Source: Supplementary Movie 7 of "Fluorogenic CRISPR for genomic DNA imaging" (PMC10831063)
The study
The authors build a CRISPR imaging tool (fCRISPR) in which a fluorescent protein carrying a degron (tDeg) is degraded unless it binds a Pepper RNA hairpin in the guide RNA held by dCas9. They use it to label genomic loci in living human cells and to follow DNA double-strand breaks and repair.

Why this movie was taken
It is one of several live recordings of breaks made at a chosen site. A U2OS cell stably expresses truncated 53BP1-Apple (red), a reporter of double-strand breaks. It was transfected with active Cas9 and a guide that cuts PPP1R2 on Chromosome 3, and with fCRISPR using YPet-tDeg (yellow), which marks a repetitive region of Chromosome 3 about 36 kb from the cut site. The view is a 3D reconstruction of confocal z-stacks in a gridded box, seen from changing angles. Stacks were taken every 0.5 h from 0 to 7 h (printed clock); what time zero corresponds to is not stated. Two Chromosome 3 spots are numbered 1 and 2. No scale is given for the movie.

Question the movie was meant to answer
While Cas9 is cutting, where are the labelled Chromosome 3 loci relative to each other and to the 53BP1 signal, and does this change over time?

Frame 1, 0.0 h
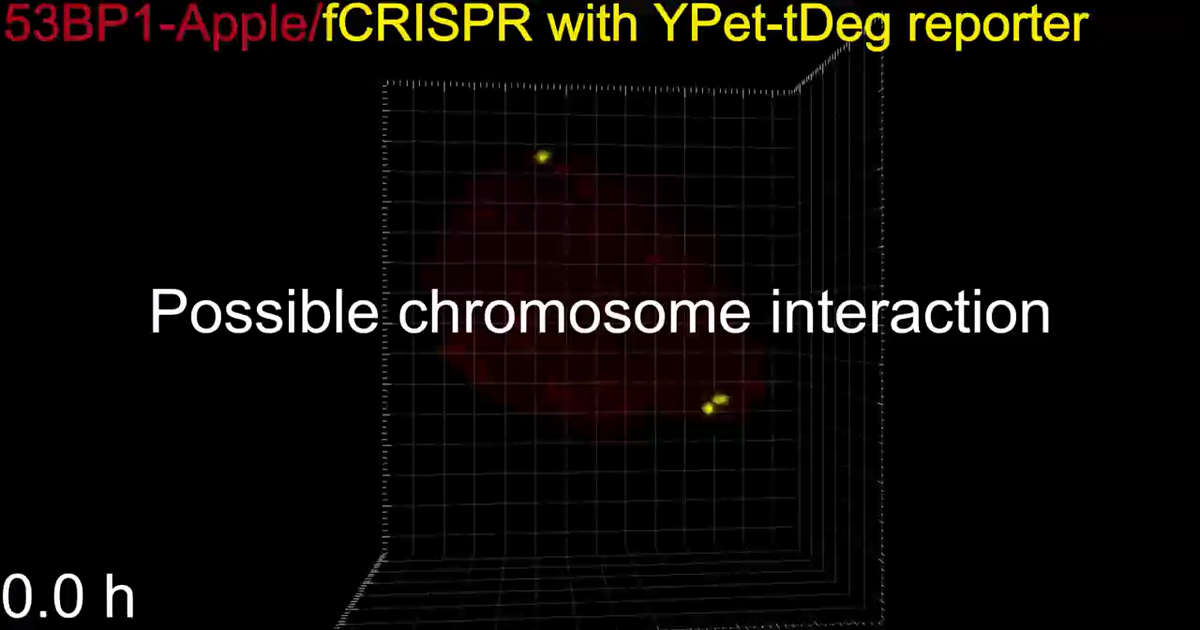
The nucleus of a living U2OS cell carries three YPet-marked Chromosome 3 loci, held far apart as one lone spot at one edge and a close pair near the opposite edge. At each locus, dCas9 on the repeats holds many Pepper-tagged guides, which shield YPet-tDeg from degradation, while unbound reporter is destroyed; the dark nucleoplasm between spots fits this. The pair is probably two copies of Chromosome 3, since companion recordings of other cells with this label also show three loci, set apart from one another; replicated sister chromatids are less likely but not excluded.

Active Cas9 is aimed at PPP1R2, about 36 kb away, so each spot stands in for a potential break site. In other work, a break triggers ATM signalling and histone ubiquitination on the flanking chromatin, and 53BP1 reads these marks and gathers into a focus that protects the ends and favours end joining. Truncated 53BP1 probably reports that recruitment without the full repair function.

Here 53BP1-Apple is spread dimly through the nucleus with a few faint patches, one near the lone locus, but no strong focus coincides with any spot. The loci therefore show no clear damage response yet, though Cas9 may already have cut and been repaired. The experiment asks whether they gain 53BP1 and move together.

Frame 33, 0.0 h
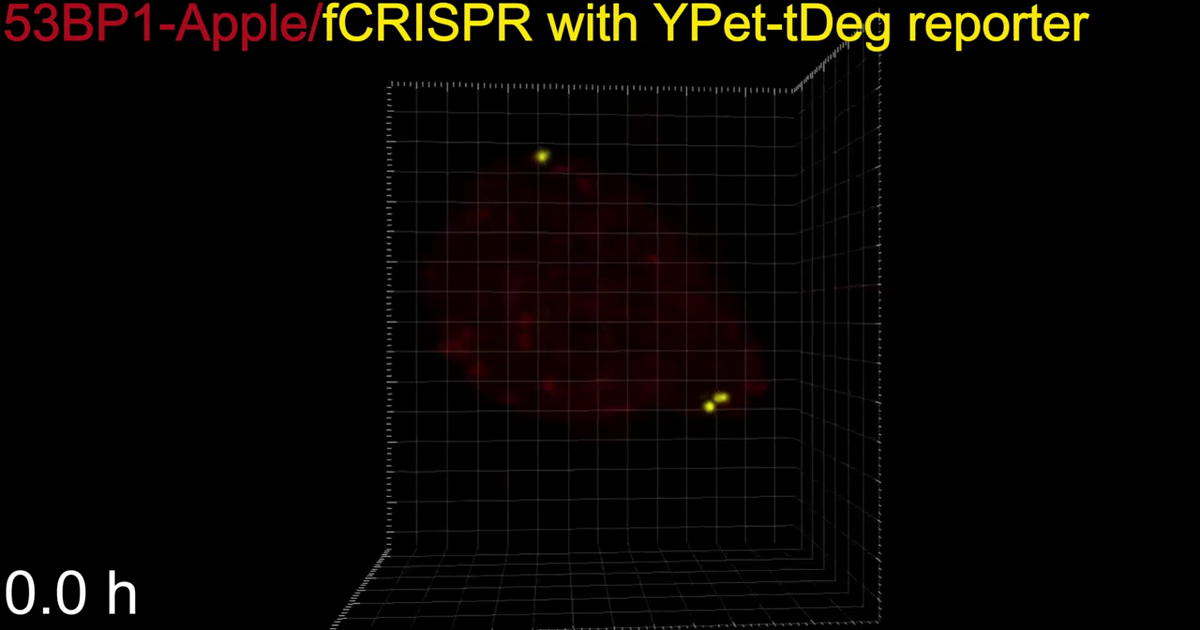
The cell has not moved on in time: this is still the 0.0 h stack, so the loci and 53BP1 are in the same state as before. With the middle of the nucleus now unobscured, 53BP1-Apple proves to be mostly diffuse, with several small, weak patches in the interior and along the margin away from the pair. None clearly overlaps a YPet-marked locus. These patches may be small spontaneous lesions, such as replication-associated damage, or just uneven reporter distribution; they do not point to a Cas9 cut at PPP1R2.

Within the pair, one locus is compact and the other slightly elongated. The elongated one could be a stretched repeat array or two barely separated sister chromatids. If it is a sister doublet, the pair would more likely be two separate Chromosome 3 copies, but a single time point cannot settle this.

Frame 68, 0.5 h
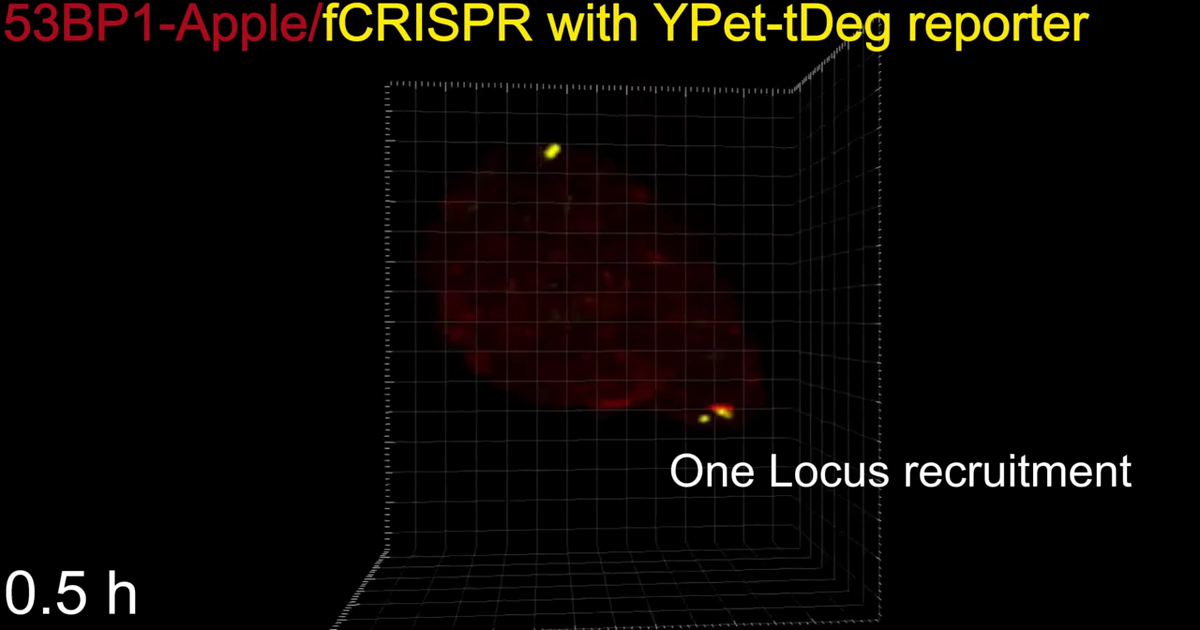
One Chromosome 3 locus has now started a damage response. A bright 53BP1-Apple focus has formed on the more elongated member of the pair, where there was none half an hour earlier, while its close neighbour and the distant lone locus remain without one. The likeliest cause is a Cas9 cut at PPP1R2 on that copy, since 53BP1 foci in other work appear within minutes of a break; a chance spontaneous lesion is less likely at this spot.

The focus overlaps the YPet mark but extends beyond it toward the nuclear interior. That fits 53BP1 gathering on modified chromatin around the break rather than on the repeats themselves, although movement between channels could add to the offset. Its absence from a neighbour so close suggests that the response stays on the broken chromatin and that the copies are cut or repaired independently. The pair has not merged, and the lone locus remains across the nucleus. A weaker 53BP1 patch along the nearby margin has no YPet-marked locus.

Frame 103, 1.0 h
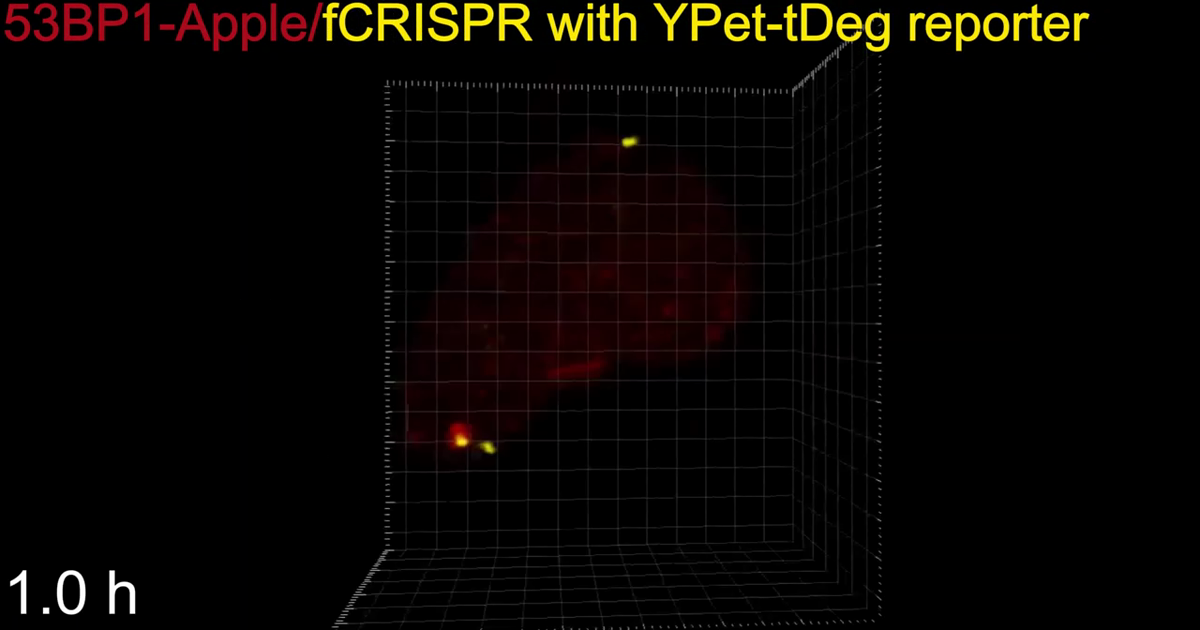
The damage response on the one Chromosome 3 copy has persisted and probably grown. Seen now from the opposite face of the nucleus, 53BP1-Apple still marks the member of the pair nearer the narrow end, as a rounder, larger-looking focus bulging toward the interior from the YPet mark. Continued spread of modified chromatin around the PPP1R2 break could enlarge it, though viewing angle may contribute. Lasting half an hour fits a break awaiting repair, or repeated cutting after accurate repair; Cas9 breaks in other work often take hours to resolve.

The pair stays close but unmerged, and its closeness held from the side, so it is not chance overlap in projection. The neighbour and the lone locus across the nucleus still lack a focus. The damaged locus now looks compact and its neighbour elongated, so the earlier suggestion that elongation meant a sister doublet is weakened. The weak margin patch without a YPet-marked locus also persists, its cause unclear.

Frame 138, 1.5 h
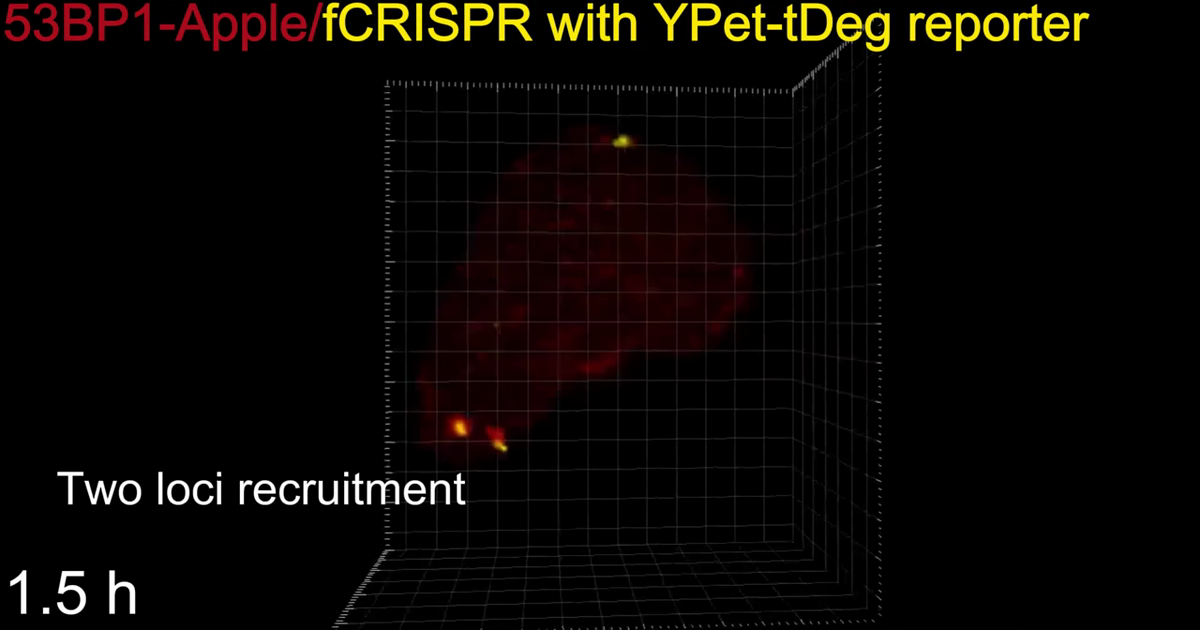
A second Chromosome 3 copy has now joined the damage response. The neighbour in the pair, marked by YPet alone at 1.0 h, has gained its own 53BP1-Apple focus, while the first locus keeps one. A gap separates the two foci, so the new one is probably a separate response to a later Cas9 cut at PPP1R2, not spread from the first break. A staggered start fits independent cutting of each copy.

53BP1 now surrounds the first YPet mark more evenly, but at the second it lies to the interior side. A fixed channel shift would not explain this difference; the locus and its modified chromatin may be rearranging.

In a matching view, the two loci sit farther apart than at 1.0 h, so damage on both has not immediately brought them together. Local chromatin motion or nuclear deformation could separate them. The lone locus has only faint 53BP1 beside it, too weak to call a focus.

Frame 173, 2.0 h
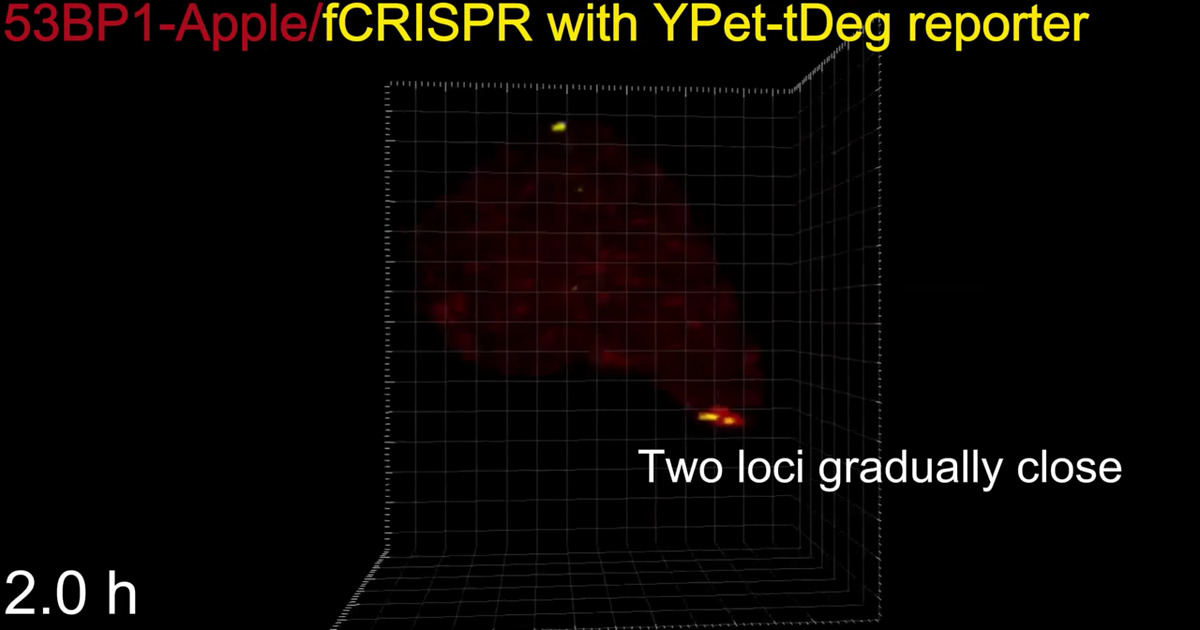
The two damaged Chromosome 3 copies have drawn together. In a comparable broad view, now from the opposite face of the nucleus, their YPet marks sit at roughly half their 1.5 h separation, while the lone locus stays across the nucleus without a clear 53BP1 focus. The loci remain distinct, but their 53BP1-Apple zones have lost the gap between them and form one nearly continuous patch, lying largely between and just inside the two marks.

In other work, broken chromatin becomes more mobile and its 53BP1 domains can coalesce, helped by 53BP1 self-association and by forces from microtubules or nuclear actin. Something similar may act here, and could bring ends from different copies close enough to be misjoined. However, these loci were also near each other before both were damaged, and moved apart by 1.5 h, so random chromatin motion or reshaping of the narrow nuclear end could explain one approach. Remaining separation in depth is not resolved in this view.

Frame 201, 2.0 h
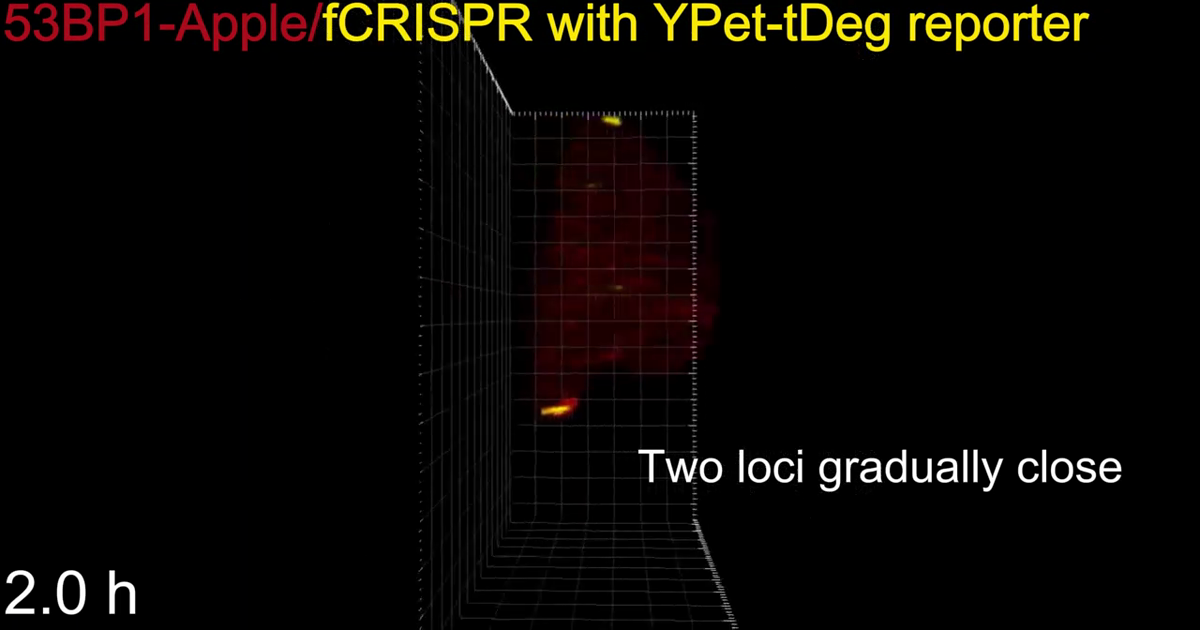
The cell is still at 2.0 h, so no new repair step has occurred, but seeing the nucleus from its edge answers the open question about depth. The two damaged Chromosome 3 copies occupy largely the same depth at the narrow nuclear end. Their YPet marks overlap into one bar there instead of splitting apart, so their approach is real proximity, not chance alignment. Axial blur stretches the lone locus in the same way, so the bar shows neither stretched chromatin nor fused loci.

The shared 53BP1-Apple patch is also off-centre in depth, lying toward one end of the bar. That fits modified chromatin extending to one side of the repeats, though an axial offset between channels could contribute. The lone locus lacks a clear focus from the side too, so its copy is probably uncut or already repaired. Two faint YPet specks inside the nucleus also lack foci; they could be weak off-target binding or residual reporter.

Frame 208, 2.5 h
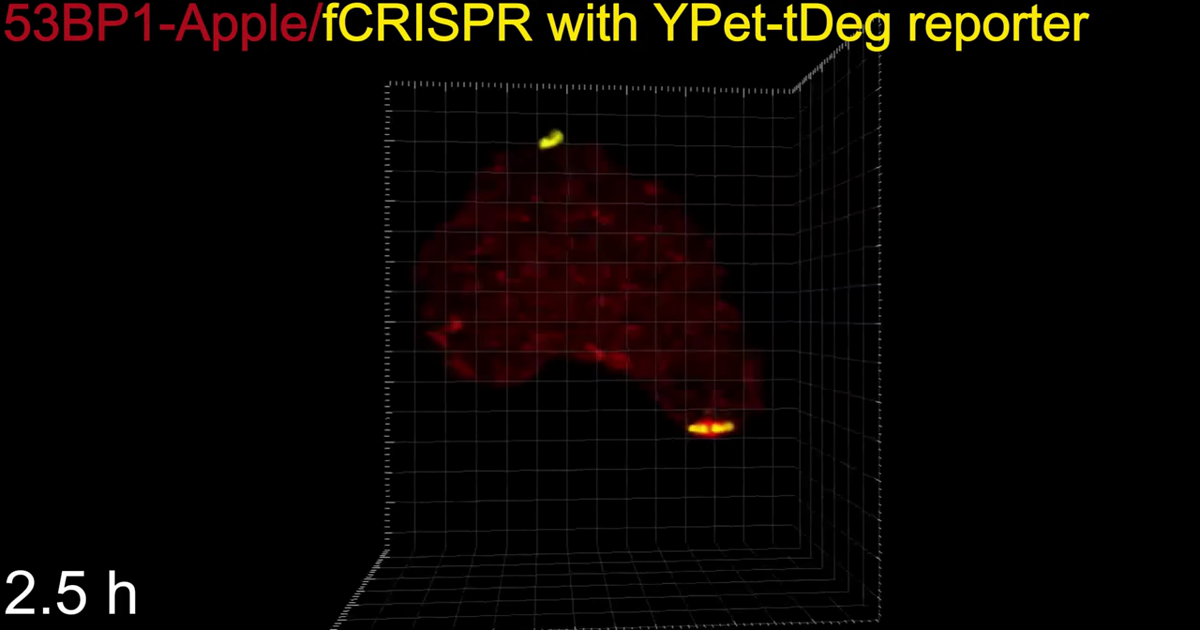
The two damaged Chromosome 3 copies have stayed together at the narrow tip of the nucleus and now lie almost end to end, with only a thin gap between their YPet marks. Their centres are no closer than at 2.0 h, about half the 1.5 h spacing. The gap looks narrower mainly because the marks are longer and brighter; the lone locus and the nuclear background are brighter too, so this is probably a change in display or labelling, not further approach. Holding that spacing for half an hour makes one chance fluctuation less likely, though slow chromatin drift or reshaping of the nuclear tip remains possible.

53BP1-Apple now forms one compact domain centred on the gap and reaching to both sides of the marks, where at 2.0 h it lay mostly to the interior side. This is what clustering of two broken sites into one repair compartment would look like, probably with the cut PPP1R2 regions facing each other. The YPet marks remain distinct, so the repeats have not merged, and the movie cannot show whether any DNA ends have been joined.

The lone locus stays across the nucleus, slightly curved and still without a focus, so the shared response remains confined to the two damaged copies.

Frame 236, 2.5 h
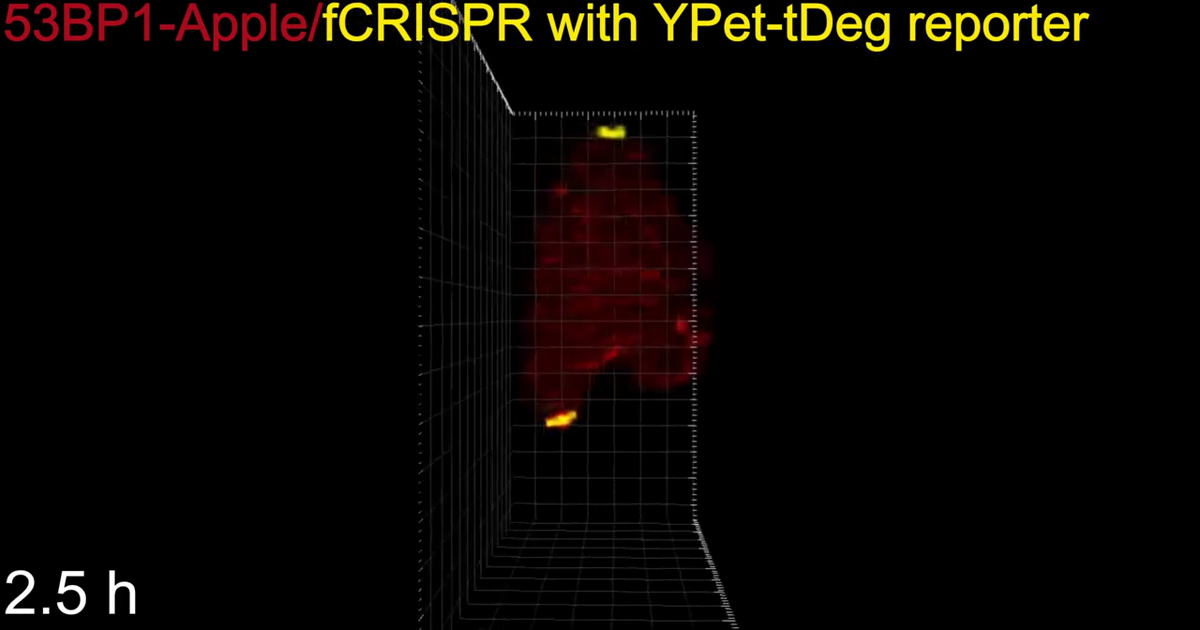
The cell is still at 2.5 h, so repair has not moved on, but other angles show that the two damaged Chromosome 3 copies are close in all three dimensions. From the edge of the flattened nucleus their YPet marks collapse into one slightly tilted bar, little longer than the axially blurred lone locus, so at most a small depth difference separates them. The thin gap seen face-on disappears only because the marks overlap in this view; it is not evidence of fusion.

53BP1-Apple now follows much of the bar, where at 2.0 h it lay toward one end in depth. This supports one repair domain spanning both copies, although axial blur could also merge two adjacent foci.

The lone locus has no focus from any angle. It and the pair lie at the very edge of the diffuse 53BP1 signal, suggesting positions near the nuclear envelope, where chromatin is often less mobile in other work; dim display of the nuclear rim could exaggerate this.

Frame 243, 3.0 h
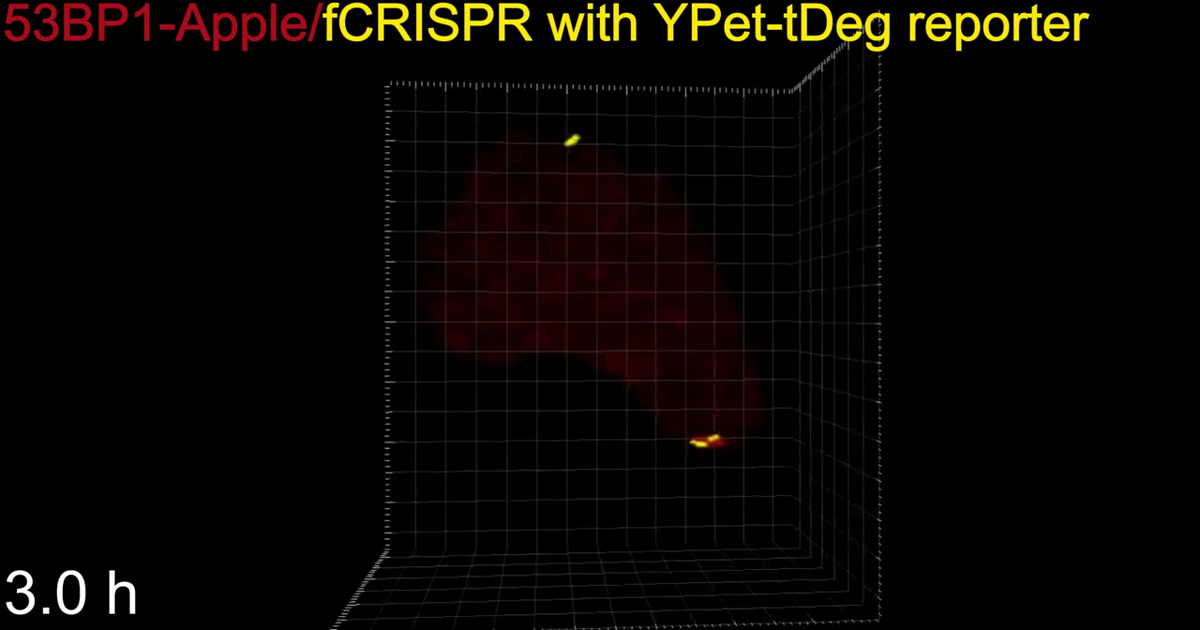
The two damaged Chromosome 3 copies have drawn closer while their shared damage response has shrunk sharply. In matching face-on views their centres now lie at about two-thirds of the 2.5 h spacing and a third of the 1.5 h spacing, with the YPet marks nearly touching end to end but slightly out of line. That is about as near as at 0.0 h, before either copy carried a focus, so the approach regains their starting distance. A third consecutive close time point favours some restraint, perhaps a shared 53BP1 domain or joined ends, but slow motion of chromatin confined near the nuclear envelope could also keep them together.

The 53BP1-Apple visible around the marks has fallen to roughly a third of its 2.5 h level. Part of this could be a dimmer display, because the nuclear background is about a fifth weaker too, but that is too little to explain the whole loss. 53BP1 release as one or both PPP1R2 breaks are repaired would fit. What remains bridges the junction and extends beyond one mark, with little around the far end of the other, so neither break response has clearly ended.

The lone locus still has no focus across the nucleus.

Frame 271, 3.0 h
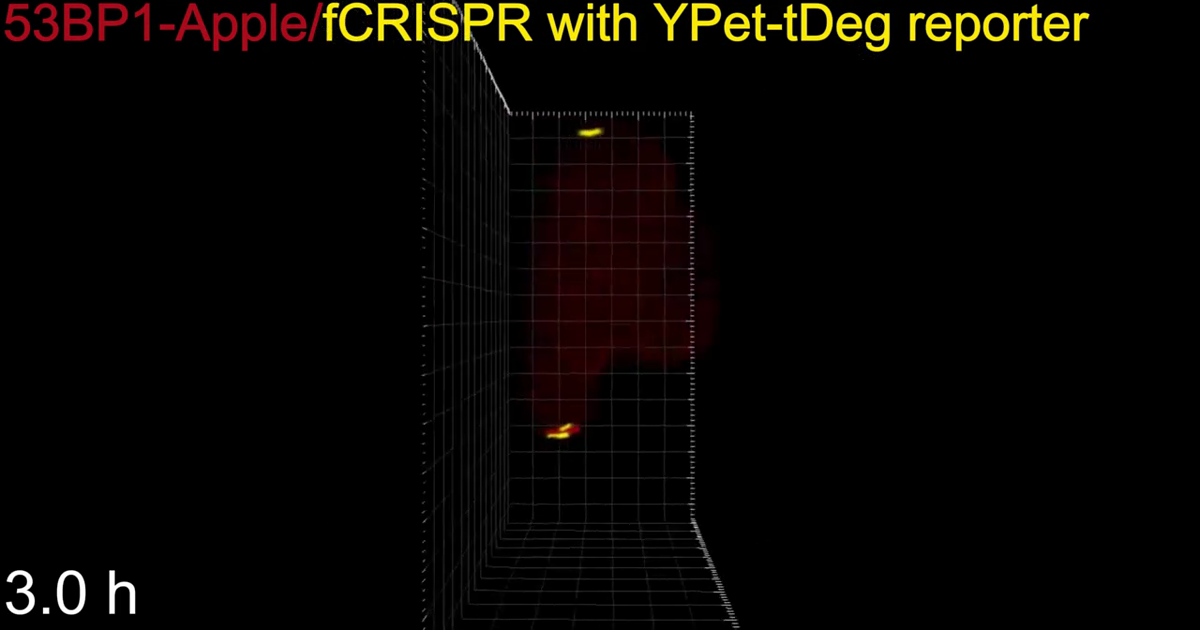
The cell is still at 3.0 h, so repair has not advanced, but turning the nucleus through its edge shows how the two damaged Chromosome 3 copies are arranged. Their YPet marks stay distinct from every angle, slightly stepped along the nuclear long axis and overlapping in depth when seen edge-on. At 2.5 h they collapsed into a single bar from the edge, so the copies have probably shifted past each other slightly while staying paired, as two loci held in a shared compartment but not fused might do; the dimmer marks at this time point also make them easier to tell apart.

53BP1-Apple fills the narrow space between the marks and emerges at both sides, more strongly on one. Both copies therefore probably still adjoin a break response, although the domain is much reduced from 2.5 h; its face-on position mainly beside one mark was partly an effect of viewing angle. Axial blur could still merge two adjacent foci. The lone locus has no focus from these angles either.

